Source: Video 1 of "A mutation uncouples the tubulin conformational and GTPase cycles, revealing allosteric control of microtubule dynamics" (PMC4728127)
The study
The authors change single buried amino acids in β-tubulin of budding yeast (Saccharomyces cerevisiae) and ask how this affects microtubule behaviour, in living cells and with purified yeast tubulin.

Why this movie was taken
It is the wild-type reference for live-cell imaging, to be compared with a matching movie of a β-tubulin mutant strain. The cells carry normal β-tubulin (TUB2) and also express α-tubulin fused to GFP (GFP-Tub1), so the white signal on the dark background reports tubulin, including microtubules. Cell outlines are not separately marked. There is a single grayscale fluorescence panel, with no drug treatment mentioned. Images were taken every 15 s and play at 4 frames/s; the file has 24 frames, so about 6 min of real time if each frame is one time point. No clock or scale bar is visible in the frames, and the pixel size is not given.

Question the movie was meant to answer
How do the GFP-labelled microtubules in wild-type cells behave over time, in length and position?

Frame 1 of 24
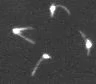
Each budding yeast cell organises its microtubules from spindle pole bodies embedded in the nuclear envelope. Their minus ends are anchored there, while plus ends reach into the nucleus to hold chromosomes or into the cytoplasm as astral microtubules. A plus end grows as GTP-tubulin adds and can switch abruptly to shrinkage (catastrophe) once its stabilising GTP cap is lost. In yeast, this repeated growth and shortening, with dynein and Kar9–myosin transport, lets astral microtubules find the cortex and position the nucleus and spindle. The experiment asks how buried residues of β-tubulin tune that switching; these wild-type cells set the baseline.

GFP-Tub1 shows four separate arrays, probably one per cell, though outlines are unmarked. Each has a compact, intense focus, probably the many short nuclear microtubules bundled beside the pole bodies or in a short spindle; no long anaphase spindle is evident. The thin, dim fibres leaving the foci are probably single or few astral microtubules. One array sends out two long ones in a V, another has fibres on opposite sides, and a third has one long, nearly straight fibre. The fourth has a strongly curved fibre, perhaps bent along the cortex. The varied lengths fit unsynchronised dynamics, but one frame cannot show which ends are growing or shrinking.

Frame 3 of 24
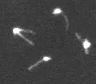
Over about 30 s, the astral microtubules mostly pivot about their anchored ends, with no clear collapse or burst of growth. The curved microtubule straightens somewhat by 15 s. In the next 15 s it swings sharply and bends again, while the intense GFP-Tub1 focus shifts and turns in the same sense. That coupling suggests a force reaching the pole body and nucleus, probably from dynein or Kar9–myosin guiding the microtubule along the cortex, though rotation of the whole cell remains possible because its outline is unmarked.

The long single microtubule also sweeps to a new angle and may shorten slightly. In the V-shaped array, one arm swings toward its partner and its base dims, perhaps as overlapping nuclear microtubules reorient. The opposed fibres of the last array move only modestly. Tilting out of the focal plane could mimic small length changes, so this interval shows searching and repositioning more securely than catastrophe or growth.

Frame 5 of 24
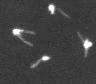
Several microtubules now change apparent length as they swing, but their brightness suggests that much of this is tilting. In the array with opposed fibres, the shorter microtubule stays the same length for 15 s, then its reach from the focus extends by about a third in the next 15 s while its partner barely changes. The extended fibre is also dimmer along its length, by about a quarter, as expected if much the same polymer swung down into the focal plane; some GTP-tubulin addition at its plus end remains possible.

The long single microtubule bows at full length, then straightens and loses about a fifth of its apparent length. It becomes correspondingly brighter per unit length, so its total GFP-Tub1 signal hardly changes. That fits a fibre tipping out of the focal plane, whereas catastrophe should remove tubulin from it.

The formerly curved microtubule straightens and appears shorter, then keeps pivoting at nearly constant length. Its GFP-Tub1 focus turns the same way and moves away from the fibre tip, strengthening the link to nuclear or whole-cell rotation; release from a cortical contact may explain the straightening. The V's arms flex but keep their lengths.

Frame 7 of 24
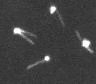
The astral microtubules are still searching mainly by swinging, and they can move independently even within one array. In the array with opposed fibres, the microtubule that had appeared to extend pivots by about 45°. It looks somewhat shorter but brighter, with a faint continuation beyond its bright segment, so tilt is a better explanation than loss of polymer. Its partner holds its angle and length, which argues against whole-cell rotation here and favours force on one microtubule, probably from a cortical motor.

The long single microtubule swings away and looks shorter with a brighter tip, then swings back and lengthens by over a third within 15 s. It dims along its length as it lengthens, and its GFP-Tub1 focus rounds up, as a tilting short spindle or nuclear bundle would. The fibre has therefore probably swung back into the focal plane with its polymer largely unchanged, though plus-end growth may add a little.

The formerly curved microtubule keeps pivoting at near-constant length, its focus again turning with it. The V narrows as its two arms swing toward each other by similar amounts.

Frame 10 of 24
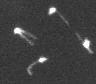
The long single microtubule has probably met the cortex and is being drawn along it, pulling its pole body and nucleus closer. It first sweeps to a new angle while straight and perhaps slightly longer. Within the next 15 s its far end bends sharply into a hook, as the GFP-Tub1 focus shifts toward the bend and stretches in line with the fibre. Simple growth against a barrier should push the focus away, so the approach favours pulling, probably by cortical dynein, although a spindle tilting into the focal plane would also make the focus look longer. In the following step the hooked part lengthens while the fibre's total GFP-Tub1 signal stays the same, which suggests existing polymer sliding around the curve more than new growth.

The formerly curved microtubule keeps pivoting at near-constant length, but its focus now appears to turn the opposite way, which weakens whole-cell rotation as the explanation. The V's arms keep a similar gap while both turn in the same sense, and the opposed fibres change little; no array shows clear catastrophe.

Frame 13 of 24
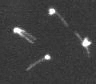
The hooked microtubule has probably lost its cortical attachment: within 15 s it springs straight at nearly the same contour length, as a stiff polymer should once its bending load is removed. Over the next 30 s it pivots and looks about a fifth longer. It dims along its length at the same time, and the total GFP-Tub1 signal falls instead of rising, so the fibre has probably come into the focal plane; this is poor evidence for plus-end growth. The GFP-Tub1 focus retreats from the tip and becomes round, as a tilting spindle or nuclear bundle would, and loss of a cortical pull could explain the retreat. The earlier pull, if real, was brief.

In the array with opposed fibres, the shorter microtubule holds its length, then extends and swings to a new angle as it thins and dims. That pairing again points to tilt, while its partner stays similar in length. The V's arms draw together until they are almost parallel, perhaps because they are crosslinked or guided to one cortical site. The formerly curved microtubule changes little. No clear catastrophe appears.

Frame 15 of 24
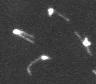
The long single microtubule has probably engaged the cortex again, repeating the earlier bending and pulling episode. In the first 15 s it bows at nearly constant contour length, so bending begins without needing much polymer growth. In the next 15 s it curls into a hook and gains roughly a tenth in length, as a plus end still adding tubulin while guided along the cell's curved edge would. Meanwhile its GFP-Tub1 focus moves toward the fibre and elongates. Pushing alone should drive the focus back, so the repeat of this pairing strengthens the case for a cortical pull, probably by dynein, though a spindle tilting into plane could still explain the elongation.

The formerly curved microtubule pivots steadily by about 20° at near-constant length. The shorter opposed microtubule swings outward and partly back while its partner turns only slightly. The dimmer V arm looks slightly shorter but brighter, so tilt explains it better than catastrophe. A bright fragment that appears at the field edge probably belongs to a neighbouring cell's array.

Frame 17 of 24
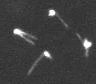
The hooked microtubule has probably lost its cortical hold a second time. Within 15 s it springs nearly straight at almost unchanged contour length, so stored bending is released without loss of polymer. Over the next 15 s it gains roughly a tenth in length and bows slightly. Its brightness per length is unchanged this time, so its total GFP-Tub1 signal rises with its length, as a plus end still adding GTP-tubulin would produce; the change is small.

As it straightens, the end of the GFP-Tub1 focus bearing the fibre moves away from the tip while the other end stays nearly fixed, turning the focus across the fibre. A straightening microtubule levering one pole of a short spindle would do this. The focus stays elongated after release this time, so its elongation alone was weaker evidence for pulling than earlier notes implied.

The less bright V arm regains its earlier reach and dims slightly, probably tilting back into plane. The shorter opposed microtubule swings inward and looks slightly shorter but brighter, which also fits tilt, while the formerly curved one keeps pivoting at near-constant length. Catastrophe remains unproven.

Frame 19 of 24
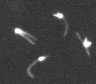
Two arrays now show the bending and drawing-in pattern, which makes cortical capture with sliding the likeliest shared mechanism. In the formerly curved array, the microtubule bends at its tip in the first 15 s and then along most of its length, at nearly constant contour length. Its tip advances around the curve while the GFP-Tub1 focus follows and elongates toward it, as expected if cortical dynein slid an existing polymer along the cell edge and towed the pole body. Growth alone would have lengthened the fibre.

The long single microtubule barely changes at first, then hooks for a third time within 15 s. Its whole focus shifts toward the bend by about a quarter of the fibre's length and turns by roughly 50°, with the fibre-bearing end moving farthest. A pull on the attached pole that tows and swivels the nucleus would do both, although displacement of the whole cell cannot be excluded. Contour length is similar or slightly shorter, so catastrophe is not established.

The shorter opposed microtubule swings outward at similar reach; its partner and the V's arms change little.

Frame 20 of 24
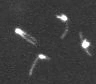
The long single microtubule loses its hook for a third time, and again the release is mostly unbending. Within 15 s it becomes only gently bowed, and its contour looks about a tenth shorter. Its total GFP-Tub1 signal drops, but by about as much as it did at the previous release, when length was kept. A brief loss of tubulin at the cortex is therefore possible, but catastrophe is not shown, and a tip tilting out of focus could look the same. Its GFP-Tub1 focus swivels by roughly 30°, the fibre-bearing end moving away from the tip while the opposite end stays nearly fixed, as a short spindle would when the pull on one pole stops.

The formerly curved array behaves differently: the tip advances farther and the focus follows at similar contour length, supporting continued cortical sliding, although cell movement could contribute. Its dim base probably lies partly out of focus.

The opposed microtubules turn in opposite senses, which excludes simple rigid rotation; one also looks shorter. The V's arms dim slightly but keep similar reach.

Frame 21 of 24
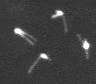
The formerly curved microtubule has probably lost its cortical hold. Within 15 s it swings back and straightens, while its GFP-Tub1 focus moves away by about a third of the fibre's length. The contour is similar or slightly shorter, so release of a bent polymer explains this better than catastrophe. Its dim base is now continuous with the focus, consistent with it having been out of focus before. The short, bright extension on the other side of the focus turns in the same sense as the fibre, so the spindle or nucleus may have rotated with it; movement of the whole cell could add to the displacement.

The long single microtubule finishes straightening with almost no further loss of length, so any depolymerization in the previous interval did not visibly continue. The opposed fibres again turn in opposite senses, fitting separate forces on each. The V's arms look sharper at similar length but no brighter, so they give no sign of polymer gained or lost.

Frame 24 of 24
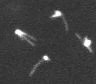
In the opposed-fibre array, the astral microtubules now turn mainly in the same sense, unlike before. Most of the shorter one's swing, roughly 35°, comes within one 15 s step. Because the GFP-Tub1 focus also shifts and changes shape, its spindle or nucleus may be rotating, perhaps from a pull on one fibre. The swinging fibre ends brighter and about a fifth shorter, but tilt could explain this.

The long single microtubule stays straight for 15 s, then bows with perhaps slight lengthening. Its focus rounds up and comes no closer to the tip, so this bend gives no sign of a cortical tow; growth against the cortex is possible. The formerly curved fibre bends slightly at similar contour length, and the V's arms keep theirs.

Over about 6 min, these wild-type arrays show extensive pivoting, repeated bending and modest length changes, without a clear catastrophe. Sampling every 15 s and focus changes could hide brief shortening, so catastrophe frequency needs many more tracked microtubules.

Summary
Yeast microtubules grow from spindle pole bodies in the nuclear envelope. Astral plus ends explore the cytoplasm, and cortical motors acting on them can move the nucleus or spindle. GFP-Tub1 shows four main arrays, each keeping long astral microtubules for about 6 min. From 0 to 90 s the fibres mainly pivoted. Their apparent lengths changed, but fibres that looked shorter were usually brighter per unit length, so much of this was probably tilting relative to the focal plane. The long single microtubule then bent into a hook three times (about 120–135, 210 and 270 s) and largely straightened within 15 s each time, while its focus shifted and turned. Cortical capture, pulling by dynein and release would explain this, but neither cortex nor motor is labelled. The formerly curved microtubule bent and its focus followed the tip at 255–285 s, then partly returned by 300 s. The V's arms converged in steps and stayed nearly parallel from about 150 s. No long anaphase spindle formed and no fibre clearly collapsed.

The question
The movie answers partly. Position changed more than length: microtubules pivoted, bent, hooked and straightened, as frames 1, 7, 15, 19 and 24 show, and all the main astral fibres were still present at frame 24. Apparent lengths changed by about a tenth to a third. In the long single and shorter opposed fibres, however, length and brightness per unit length varied inversely across the movie, and the long fibre's total signal did not follow its length. The large changes at frames 4–5, 6–7 and 11–13 are therefore poor evidence for growth or shrinkage. The best growth candidate is the tenth gained by the long fibre at frames 16–17, where signal rose with length; the loss of about a tenth at frame 20 is ambiguous. Tilt, 15 s sampling and few fibres prevent reliable growth, shrinkage or catastrophe rates.

The companion movie labelled *tub2-150* (T238A) looks more dynamic, not less. In one cell a long fibre shrinks to nothing over about a minute, at constant brightness per unit length, and other fibres vanish. With so few cells per strain, this cannot establish the mutation's effect.

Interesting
1. The astral fibres persisted for nearly 6 min without clear collapse. Elsewhere, wild-type cytoplasmic microtubules directed to the bud lived 131 s on average [PMC2958848], and wild-type astral microtubules had about 0.9 catastrophes per minute of polymerization and were paused about a fifth of the time [PMC8637541]. Long, persistently paused astral microtubules are described for a stabilising β-tubulin mutant, *tub2*-C354S [PMC8637541]. Cell outlines also stay invisible here, whereas the companion movie shows a clear cytoplasmic haze; less soluble GFP-tubulin or different image processing could explain that. Possible causes of the persistence are selection of long fibres, bundles that hide single-filament loss, a different cell-cycle stage, or exchanged movie labels. I am confident of the persistence, but not its cause; exchanged labels are only a guess. Checking the original files, sequencing *TUB2* in the strain and faster volumetric imaging of many cells would test these.

2. One microtubule hooked repeatedly, roughly 60–90 s apart, with focus movement. Repeated dynein capture and release could cause this; growth against the cortex is an alternative. In other work, dynein can pull by sliding a microtubule along the cortex or by capturing its end as it shrinks [PMC6080947]; the preserved fibre here fits sliding better. I am confident of the bending and moderately confident of a pull. Cortex, pole-body and dynein markers, with *dyn1Δ* and *kar9Δ* cells, would separate these.

3. The V's arms stayed close, with similar lengths, after about 2.5 min. They may be crosslinked or guided to one cortical site; chance is possible. My confidence is low. Kar9 and Bim1 imaging and paired tip tracking would test it.

